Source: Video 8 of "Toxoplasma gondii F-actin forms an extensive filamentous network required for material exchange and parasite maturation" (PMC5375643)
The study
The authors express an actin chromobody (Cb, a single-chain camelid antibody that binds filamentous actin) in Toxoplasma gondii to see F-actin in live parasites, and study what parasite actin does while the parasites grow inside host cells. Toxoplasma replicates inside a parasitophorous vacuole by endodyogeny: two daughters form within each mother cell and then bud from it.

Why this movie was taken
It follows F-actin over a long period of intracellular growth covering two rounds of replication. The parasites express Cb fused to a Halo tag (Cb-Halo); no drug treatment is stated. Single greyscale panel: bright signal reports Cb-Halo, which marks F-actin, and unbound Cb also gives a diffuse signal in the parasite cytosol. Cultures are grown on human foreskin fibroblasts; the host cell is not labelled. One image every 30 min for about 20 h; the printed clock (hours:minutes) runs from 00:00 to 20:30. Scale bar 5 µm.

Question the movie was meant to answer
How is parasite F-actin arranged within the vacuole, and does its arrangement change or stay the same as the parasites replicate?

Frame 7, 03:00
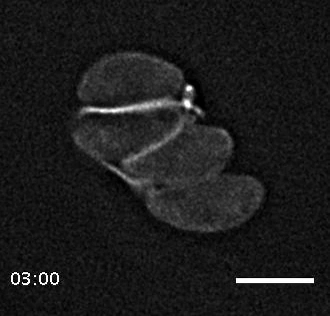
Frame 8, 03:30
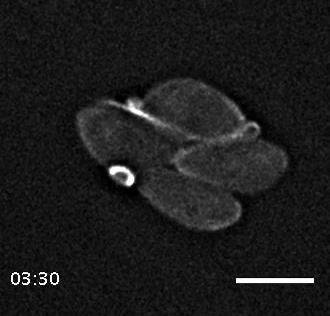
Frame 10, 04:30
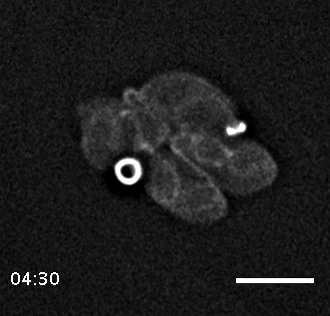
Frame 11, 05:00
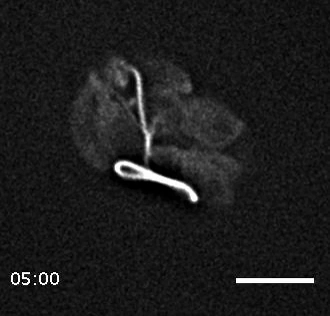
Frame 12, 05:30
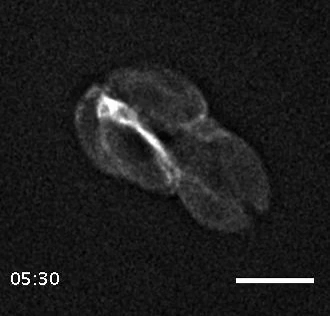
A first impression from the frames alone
F-actin bundles take toroid and racquet shapes, and a closed ring becomes a racquet within 30 min. Seen: a crescent (frames 8-9), an even closed ring about 1.7 µm across (frame 10), then a loop with a thick tail (frame 11), gone by frame 12. A loop with a tail also appears in frames 1 and 26, so the shape recurs about 12 h apart. Established: semiflexible polymers that attract one another or are crosslinked can collapse into toroids and racquets, and actin bundles confined in small vesicles form rings. Inference: parasite F-actin may behave as a cohesive, bendable bundle that stores length by coiling when it leaves the space between cells, and pays it out again. That would explain fast loss and return of long cables without large turnover. Motor-driven coiling, or a bundle lining a small membrane bag, are alternatives. 30-min sampling does not prove that ring and racquet are the same bundle.

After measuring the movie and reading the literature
Parasite actin forms rings, crescents and lassos
In one dividing Toxoplasma vacuole, bright actin at the edge appears as a crescent, then a ring, then a loop with a tail; the likeliest but unproven cause is actin around the leftover mother-cell compartment, and coiling of one cable was not shown.

What is missing comes first. Video 8 has no membrane label, no depth information and 30-min steps, and its bright objects are clipped. Nobody can follow one filament from ring to lasso in it. The whole claim rests on one sequence in one vacuole.

When Toxoplasma divides, two daughters bud from each mother and leave a remnant, the residual body, at their posterior ends. The source paper says cables between parasites retreat there and form rings as daughters emerge.

The first reader saw the shapes correctly: crescents of 1.78 and 1.74 µm, a ring 1.75 µm across, a loop with tail 5.73 µm long, then nothing at the edge. Of two claimed repeats, frame 1 holds and frame 26 is only an open loop with a rod.

One sticky bundle coiling and uncoiling is not shown. A single-turn ring 4.1 µm around would flatten to about 2.1 µm, so several hidden turns or new actin are needed. In Video 9, ring signal did not rise as cables vanished, but ionophore and clipping make this weak.

Video 12, at 6-min steps with an inner-membrane marker, favours a simpler picture. Rings sit outside the parasites at their posterior ends, where a filled remnant was just seen. One object reads as ring, crescent, parallel rods and rod in successive frames, as a tumbling compartment could. Many lumens are filled: both crescents, the late ring in 5 of 5 frames and 17 of 18 holes in Video 12. This count is generous, because small holes fill by blur. The two cleanest small rings, Video 8 frame 10 and Video 12 frame 3, are dark inside, which fits a plain hoop as well. I therefore give the residual-body explanation about 65%, and coiling and separate assembly about 15% each.

The paper prints the rings in Figures 7A and 8A and draws a ring with cables in Figure 9; Figure 3A shows posterior loops in fixed cells and Figure 7B a ring with a tail. It leaves out both lasso frames. The nearest paper, PMC6744512, already describes self-associating bundles and a circular actin scaffold in the residual body. What is left is a brief ring-with-free-tail state: two events, one each in Videos 8 and 12, cause unknown. Late rings in Video 8 lasted about 6 h without one. Fast, unsaturated 3D imaging with a membrane marker, and photoactivation of a ring, would decide.

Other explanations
1. One cohesive bundle coiled as a toroid and paid out as a racquet: about 15%. For: smooth curves, dark lumen in the two cleanest rings, self-association of bundles in the residual body reported in 2019. Against: a single-turn ring about 4.1 µm around flattens to about 2.1 µm, whereas the lasso is 5.7 µm long with at least 8 µm of contour, so it needs at least two turns or new actin; saturation hides turn number, so this is not disproof. Video 9: outlying-cable signal fell 100k to 55k and ring signal did not rise (102k to 77-93k), but ring clipping rose from 74 (mostly 36-62 later) to about 118 pixels, so a gain could be hidden, and ionophore breaks the network.
2. Ring dissolves and a separate lasso assembles or comes into focus: about 15%. For: 30-min sampling, vacuole reorients, tubule FRAP recovers in about 60 s, bright signal in the frame rises 138k to 228k from frame 10 to 11.
3. Motor-driven twisting, as in filopodia: about 4%. Untested.
4. Image processing artefact: about 1%. Dependence of these shapes on Cb level is untested; high Cb stops granule motion.

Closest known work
Nearest opened: PMC6744512 (in part), live SIM and SMLM of Toxoplasma: circular flow and transient self-association of actin bundles, a 'circular actin bundle scaffold' in the residual body, in a confined space. Same: ring and cohesion. Left as new: the brief ring-with-free-tail state only, not found in passages read.
PMC5375643 (source, opened): same rings, assigned to the residual body; ring with tail pictured in Fig 7B and drawn with cables in Fig 9.
PMC6372287 (opened in part): formin FRM3 makes residual-body F-actin; shape not the subject.
PMC7680900 (opened in part): fascin-actin bundles in vesicles, kinked peripheral bundles and protrusions; in vitro.
PMC8960877 (opened in part): filopodia buckle and coil by twist; no closed rings in passages read.
Abstract only, not opened: PMC5477499 (myosin-dependent cell-cell communication), PMC6785269 (CAP and the residual body), PMC8478941 (actin rings and asters in vesicles), PMC13039813 (actin rings in droplets).

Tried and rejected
Ring-to-lasso mass comparison: 43-51% of object pixels clipped. First scale-bar reading (97 px) included clock text; corrected to 78 px. Cable-to-ring transfer in Video 9: no rise, but clipped, under ionophore, and the fixed 20-px circle includes cable bases. Sum of bright signal in Video 8: 138k, 228k, 215k in frames 10-12 while dimmer signal goes 440k, 315k, 360k; assembly, focus and reorientation not separable. Interior-fill test in Video 12: 17 of 18 holes filled, weakened by tiny holes, green bleed and the dark frame 3 ring. Frame 26 as a second racquet: open loop and rod only. Literature searches for racquet or hairpin actin gave no cellular match.

